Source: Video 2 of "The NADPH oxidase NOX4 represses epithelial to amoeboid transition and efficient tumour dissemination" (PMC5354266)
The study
The authors work with human hepatocellular carcinoma cell lines that differ in how much they express NOX4, an NADPH oxidase that produces reactive oxygen species. They silence or overexpress NOX4 and examine cell shape, adhesion, migration and invasion.

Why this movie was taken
It belongs to a set of three time-lapse movies comparing PLC/PRF/5 cells carrying a control shRNA (Video 1) with cells carrying either of two NOX4 shRNA conditions (Videos 2 and 3). This one shows stably transfected PLC/PRF/5 shNOX4#2 cells, as labelled in the opening frame. Cells were seeded on top of a thick layer of collagen I/Matrigel and filmed with a 10x objective. The image is greyscale transmitted light, apparently phase contrast, with no fluorescent marker described. There is a single panel. No frame interval, total duration or scale bar is given. The file has 299 frames, but only about 101 are distinct, so many repeat.

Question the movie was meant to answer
How do cells with silenced NOX4 behave and move on a soft matrix, for comparison with control cells?

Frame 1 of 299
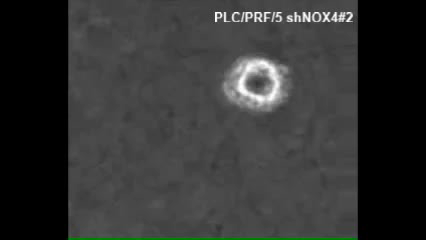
The system is a single human hepatocellular carcinoma cell, PLC/PRF/5, resting on a thick, soft bed of collagen I and Matrigel. Such a cell grips matrix through integrins, and what it does next depends on the balance between actin polymerisation, which pushes the membrane outward, and actomyosin contraction, which RhoA and ROCK drive and which keeps the cell round or makes it bleb. On a compliant gel, adhesions carry little load, so carcinoma cells can move either by protruding and pulling or by a rounded, weakly adhesive, amoeboid mode. NOX4 makes mainly hydrogen peroxide, which in other cells modifies phosphatases, kinases and cytoskeletal regulators that set this balance. Here a shRNA has lowered NOX4, and the question is whether the cell's shape and motility shift relative to the control.

At the start the cell is rounded and alone, with no neighbours to form junctions with and no elongated process or obvious front and rear. Its thick body refracts strongly, giving a bright rim around a dark centre. The fainter, uneven fringe outside could be short protrusions or blebs, though phase halo and defocus contribute. One still cannot separate recent seeding from a stable rounded state, nor show movement.

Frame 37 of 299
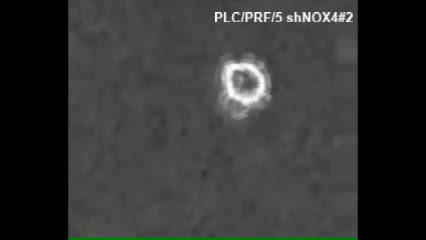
The cell is restlessly deforming its surface without committing to a direction. Its body stays compact and rounded while short lobes appear and disappear around the perimeter. A small knob on one flank is gone soon after it forms, then a larger, curved-edged lobe swells from the opposite side and is taken back, and new bulges follow at other sites. So the fringe seen at the start does include real, dynamic protrusions.

This fits cortical blebbing, in which myosin-driven pressure pushes membrane off the actin cortex before a new cortex contracts and retracts it. The thin curved lobe could equally be an actin-driven ruffle, and without a frame interval their lifetimes cannot decide it. No lobe becomes a lasting front, probably because none gains firm grip on the soft gel. The cell shifts by less than its own diameter, and matrix specks drift the same way, so true migration is slight. Whether low NOX4 causes this needs the control.

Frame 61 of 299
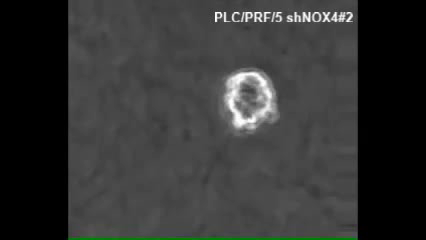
The cell goes on blebbing around its whole perimeter, but now the deformation also reaches the cell body. A round, detached-looking knob on one flank is replaced by a lobe on the opposite shoulder. Then a broad bulge pushes out from one end, leaving the body notched and pear-shaped. That bulge is taken up into a larger oval body, which still carries small lobes at the other end. The knob's smooth round form favours a pressure-driven bleb over a ruffle, and the broad bulge probably means cytoplasm flowed into a locally weakened cortex.

By the end the refractile rim is thinner and the interior broader and more textured, so the cell may be flattening slightly onto the gel, though defocus could add to this. The gel drifts the same way as the body, and once that is subtracted the body has moved by only about a seventh of its diameter, partly through reshaping, and still has no stable front. A faint line appears in the gel near the cell, possibly matrix under tension or merely a focus change.

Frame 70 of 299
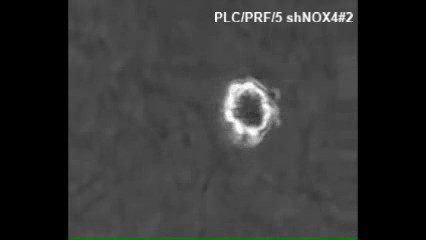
The cell keeps contracting and bulging without settling into a polarised shape. It first draws in to an angular body with a broad, soft lobe at one end and a tapered tip at the other. It then rounds up with bulges on both flanks, and finally lengthens again with a lobe at the former tapered end and thin flaps along one side. Deformation on several sides in turn suggests that cortical tension stays high and that weak spots keep shifting, probably as myosin contracts the actin cortex. A small knob recurs on one shoulder, perhaps a site slow to heal, though it could be a new bleb each time. The flaps could also be actin-driven ruffles.

The slight flattening I suggested earlier has not held: the rim is thick again around a compact, dark interior, so firm spreading has not begun. Most of the cell's displacement is shared by the surrounding matrix, leaving little net migration. The faint line shifts with the gel, so it is probably a matrix feature, not proof of traction.

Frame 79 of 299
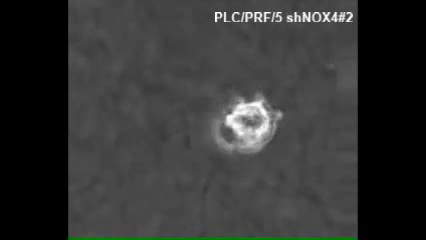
The cell has shortened and pushed out its largest lobe of this interval, so blebbing is growing stronger on one side rather than settling. The elongated body first draws into a compact, rounder form with small lobes on both flanks. It then throws up a peak and a shoulder lobe opposite a broader bulge. By the end the body has shrunk further, and a wide, smooth-edged lobe with a dark interior swells beside it, joined to a thin skirt around that side.

The lobe's even curve suggests cytoplasm forced under a detached membrane by cortical contraction, probably myosin-driven. The skirt could instead be an actin-driven ruffle. The opposite edge has withdrawn while only short knobs remain there, and nearby matrix specks have barely moved. The body's shift of about a fifth of its diameter is therefore mostly retraction and reshaping. Whether this brief asymmetry becomes a leading side depends on the lobe gripping the gel, which is not yet shown.

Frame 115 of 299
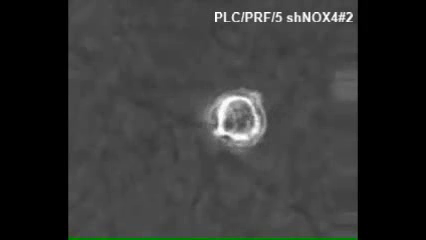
The cell has withdrawn the large one-sided lobe without turning it into a front, so that asymmetry was transient and blebbing is again distributed around the body. The lobe first collapses into a compact, round cell with a thin skirt, as expected if new actin cortex forms under the bleb and myosin pulls it back. The body then lengthens and pushes out small rounded lobes on one flank, followed by lobes on the opposite shoulder and along the flank again. Such shifting sites suggest repeated local failure of a tense cortex rather than sustained, polarised actin assembly.

By the end the body is smoother, with a narrow skirt and one pinched corner near the former large lobe. The corner may be a small point of matrix attachment, or just an incompletely retracted bulge. Relative to nearby matrix the cell has moved by roughly a third of its diameter, but in the direction opposite to its previous shift, so it has come back rather than travelled. A weakly held cell rocking on the gel as it reshapes would do this. The broader, textured interior hints at flattening, but an earlier similar change reversed.

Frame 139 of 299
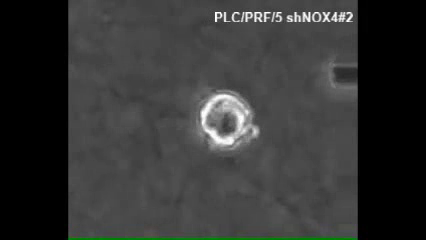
The cell goes through two further bouts of bulging on one side, the first displacing much of its cytoplasm into one end, and still gains no front. Its body first becomes angular, then stretches into a waisted shape with a broad bulge. Next a rounded body with a large, textured lobe appears, as if the bulge were being squeezed off from the main body. The lobe breaks up into smaller lobes and a round knob, and the cell becomes compact and nearly round. The same side then erupts again as a crumpled cluster of lobes, which shrinks to one stalked knob. Probably cortical myosin drives cytoplasm through a weakened region, then a rebuilt cortex pulls it back piecemeal; actin ruffling could add to the textured lobes.

The pinched corner does not last, which weakens the idea that it was a firm attachment. Renewed eruption after full compaction suggests a cortical weak spot that outlives a single bleb. The cell and nearby matrix features shift together, so it has barely migrated, and the earlier hint of flattening has again reversed.

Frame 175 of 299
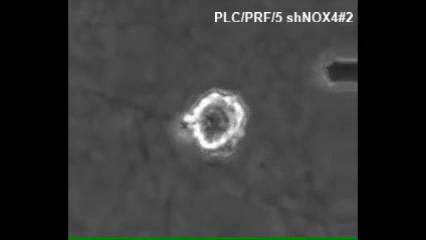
The cell keeps its rounded, contractile state, but the site of deformation moves to the opposite flank, where a narrow forked protrusion now projects. The stalked knob is first reduced to short lobes on its original side while the body becomes squarish, then rounds up. A small nub appears across the cell, and that flank turns angular and notched before smoothing again. A thin flap then spreads on the original side and shrinks as the forked process emerges opposite.

The alternation fits a tense actomyosin cortex that yields at one site while another is repaired. The new process is narrower and more irregular than the smooth lobes, so it might be an actin-supported extension or a small contact with matrix; a partly retracted bleb is also possible. Its persistence would help decide. Nearby gel features drift the same way as the cell, at least as far, so there is still no clear migration toward this protrusion, and no sustained spreading.

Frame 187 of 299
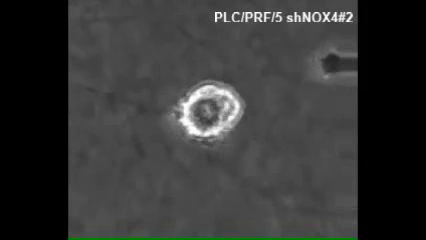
The cell withdraws the forked process and then protrudes again from the same flank, so this region is repeatedly active but still not a stable front. The fork is first taken back almost completely, leaving a smooth, nearly round body, which argues against firm matrix anchorage. A short, grainy fan then spreads from that flank, shrinks to a ragged edge, and ends as a few small projections. Its irregular texture resembles a cluster of small blebs or an actin-rich ruffle more than one large pressure-driven bleb; phase contrast cannot separate these.

Across the cell, the body wall broadens into a paler crescent beneath the rim, and thin folds come and go along an adjacent edge. Cytoplasm may be pushed there as the cortex contracts, or that margin may be thinning, though focus also changes. About half of the displacement is shared with the gel. The remainder, roughly a tenth of a cell diameter, runs mostly sideways rather than toward the active flank, so these protrusions are not pulling the cell along.

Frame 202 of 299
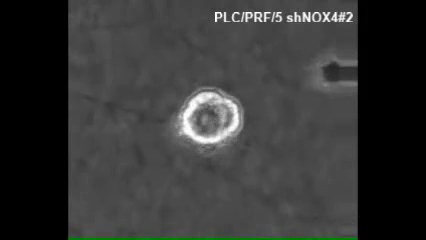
The cell has quietened into a rounder form, with smaller surface protrusions than in earlier cycles, though it remains active. The ragged projections on the previously active flank are withdrawn while the body becomes egg-shaped. A small knob then forms near the same place, and by the end only a low, grainy edge remains. Thin folds keep changing along the adjacent margin. The cortex probably still yields there, but reseals before much cytoplasm escapes; lower myosin-driven pressure or a better-anchored membrane would each explain this.

The paler crescent on the opposite side persists through these shape changes, making a momentary focus shift less likely. A shallow notch in the shoulder beside it suggests a broad bulge held against the main body, although local thinning would also fit. The cell keeps its thick refractile rim and moves almost exactly with the surrounding gel, so this calmer phase brings neither firm spreading nor migration.

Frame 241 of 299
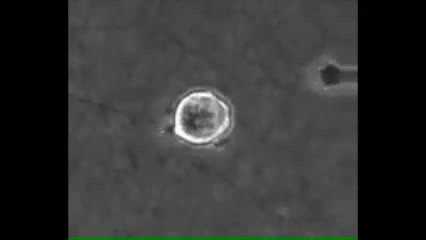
The cell reabsorbs the broad bulge it had held beside the main body and returns to one nearly round outline, still without polarising. The pale crescent first stands out as a shoulder with a notch at its base, then the notch fills and the bulge merges into the body. This supports a cytoplasm-filled bulge over local thinning, probably drawn in as a rebuilt cortex contracts. A paler zone then appears briefly along an adjacent margin, so internal rearrangement continues with little change in outline.

On the opposite, earlier active flank, a small pointed corner persists through much of this interval, and a faint irregular projection with a speck lies just outside it at the end. This may be a weak matrix contact or a new thin protrusion, although debris is possible. The rim is thinner and the interior more textured, but focus has also shifted, so flattening remains unproven. Nearby gel features account for most of the displacement, leaving no clear migration.

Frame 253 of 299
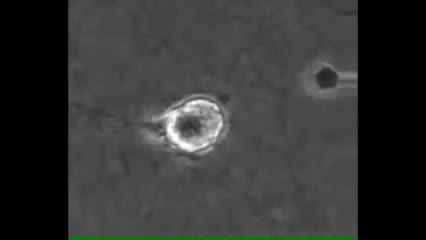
The cell now extends its most directed protrusion so far, a tapered, fan-like process about half a cell diameter long, from the flank that was repeatedly active. The small projection there first disappears, so it was not a lasting anchor. The body then draws into a lemon shape with a point on the opposite side, and that point is absorbed as the cell rounds again. A faint veil next appears on the active flank, and the pointed process quickly follows, drawing the neighbouring body edge into a slope.

This straight-sided taper differs from the earlier round blebs and suggests actin-supported extension, perhaps with its tip gripping matrix and under tension. It points along a line in the gel that is separate from the faint line seen early on. This second line already met the same flank long before the process formed, being traceable from about frame 100 and growing more distinct since. A matrix fibre may therefore be guiding the process, and contact with it could be why this flank kept protruding, though the alignment could be chance. The body remains rounded and has moved little beyond the gel's own drift, so this is a possible front, not yet migration.

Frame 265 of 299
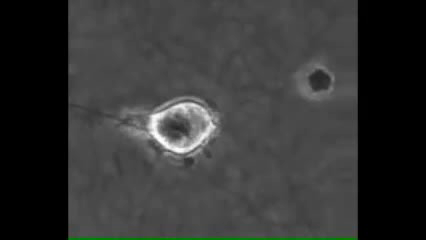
The cell has kept its fan-like process and now draws its body toward it, the most sustained polarity so far. The process first broadens into a faint veil. The body then tapers into it as a teardrop while a dark knob appears near the tip, and the veil spreads again, reaching slightly farther than before. Persistence through these changes favours actin-supported extension with some grip on matrix over a passing bleb. A second point then forms at the opposite end, leaving a lemon-shaped body, perhaps because tension runs along the cell between two weak attachments.

The line in the gel runs into the process and now looks narrower, though no darker than before. This fits a fibre being gripped and drawn taut, but a small focus change would look similar, and the line's earlier presence makes it less likely to be a new extension of the cell. Small knobs still come and go on a side flank, so cortical activity continues. The body gains about an eighth of its diameter beyond gel drift, mostly by lengthening at the front, so migration remains slight.

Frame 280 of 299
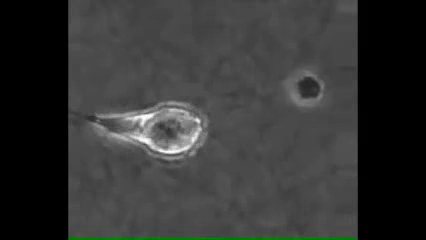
The cell has turned its tentative front into a true elongated process, now roughly one body diameter long. The veil first condenses into a narrow extension with a blunt, dark tip. Its base then widens and the tip advances along the line in the gel, ending as a smooth cone continuous with the body. The line's outer part remains visible beyond the tip, so the process probably follows a matrix fibre, although a long, thin cell extension being thickened is also possible. Straight edges suggest membrane under tension between a gripping tip and a contractile body, probably with actin polymerising at the tip.

The point at the opposite end is absorbed, and small knobs and grainy blebs come and go there, leaving one dominant pole. The body's rim thins as the cone fills, consistent with cytoplasm entering the process and some flattening, though focus may contribute. Beyond the drift shared with the separate dark object, the body has barely moved: this is elongation before any clear translocation.

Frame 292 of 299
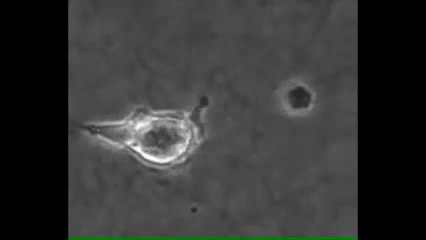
The cell holds its long process while blebbing strongly at the opposite end, so it now combines a stable, probably anchored pole with a highly active rear. Several dark, rounded knobs swell from the rear margin and give way to a larger one with a thin flap on the adjoining shoulder. The interval ends with a stalked knob projecting there and a low bulge near the base of the process. The rounded knobs fit pressure-driven blebs, probably concentrated where cortex attachment is weakest as myosin tension builds against the elongated front. The stalked knob is more ambiguous: a bleb on a membrane tether, a thin actin-supported protrusion and adherent debris are all possible.

The process keeps its taper and its alignment with the line in the gel, which supports continued grip. Its tip gains no ground, and the body moves almost exactly with the separate dark object. Polarity is thus sustained, but rear blebbing has not yet been converted into forward migration.

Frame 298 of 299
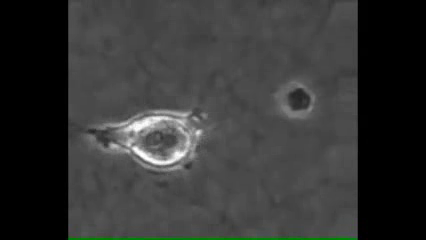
The cell ends the movie still polarised, with its rear blebs shrinking and its tip newly roughened. The stalked knob is replaced by a rounded knob at the same shoulder, while paired lobes appear at the rear and the low bulge at the base of the process becomes a round knob. Most of these then shrink or vanish, leaving a smooth flank and small rear remnants, as expected if rebuilt cortex retracts blebs. The stalked knob was therefore probably part of the cell, though loose debris is not excluded.

The process then loses its clean point: small dark lobes roughen its end and one edge. These may be actin-driven ruffles probing the matrix, or blebs as tension shifts toward the tip. They show only in the last image, so a lasting shift of activity from rear to tip cannot be claimed. The tip does not advance, and the body keeps pace with the separate dark object. Over the movie, this cell has thus moved from scattered blebbing to one sustained process with little migration; attributing that to low NOX4 requires the control.

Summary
A cell on soft matrix balances actomyosin contraction, which keeps it round and drives blebs, against actin-driven protrusion and integrin grip, which let it elongate. This PLC/PRF/5 shNOX4#2 cell passes from mostly the first state to a mixture of both. It starts rounded (frame 1) and until about frame 175 it blebs on shifting flanks, its outline changing by about 17 to 20% of its area from one distinct image to the next. Even the large one-sided lobe at frame 79 is withdrawn by frame 115. From frames 175 to 187 one flank protrudes repeatedly. A quieter, rounder phase follows (about 4 to 8% change, roughly frames 196 to 223). A tapered process appears on that flank at frame 253, persists through frame 265, and is roughly a body diameter long by frame 280. Rear blebbing is strong at frame 292. By frame 298 the cell is a teardrop with a thinner rim and clearer interior structure, consistent with some flattening. No frame interval is given, so durations and speeds are unknown. Actin, myosin and adhesions are inferred, since nothing is labelled.

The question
The movie answers the question partly. This NOX4-silenced cell stays rounded and blebs without a lasting direction for most of the recording (frames 1 to 241), then elongates along one axis (frames 253 to 298). Little of this becomes travel. The gel itself drifts by about one and a half cell diameters; corrected for that, the body ends only about a quarter of a diameter from where it began. A shift of about a third of a diameter by frame 79 is undone by frame 115, and about a fifth is gained toward the process after frame 187.

The companion movies help with comparison. In Video 1 the two isolated control cells are also round, but their outlines change only about 3 to 7% per image, with a few thin spikes and no long process. In Video 3 a pair of cells carrying the other shRNA blebs early, then becomes round and quiet without elongating. Vigorous blebbing, more than roundness or the late elongation, is thus what the silenced cells share. With so few cells, this is suggestive and does not prove that lower NOX4 causes it; many tracked cells and NOX4 re-expression are needed.

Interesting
The eventual front arises on the flank that was repeatedly active from about frame 175, despite full withdrawals. A line in the gel already met that flank from about frame 100, so fibre contact could bias the site, as could local cortical weakness or lingering polarity signals. My confidence is moderate, from one cell. Imaging labelled actin, ezrin, active Rac and collagen in many cells would test these.

The process then follows that line (frames 253 to 280). Because the line predates the process and became more distinct mainly before it formed, its sharpening is weak evidence that the process pulls it taut; guidance along an existing fibre is simpler. Local focus or an earlier thin cell extension remain possible. Confidence is low to moderate. Reflectance imaging of collagen with a membrane label, or laser cutting the line, would separate these.

Rear blebs accompany the stable process (most clearly frames 286 to 298), suggesting a hybrid of mesenchymal and amoeboid behaviour. The coexistence is clear, but the mechanism is not. Bleb formation elsewhere needs myosin contractility, with ROCK among its activators [PMC9337749], so inhibiting either should reduce the blebs, and blocking β1 integrin should collapse the process, if this view is right.

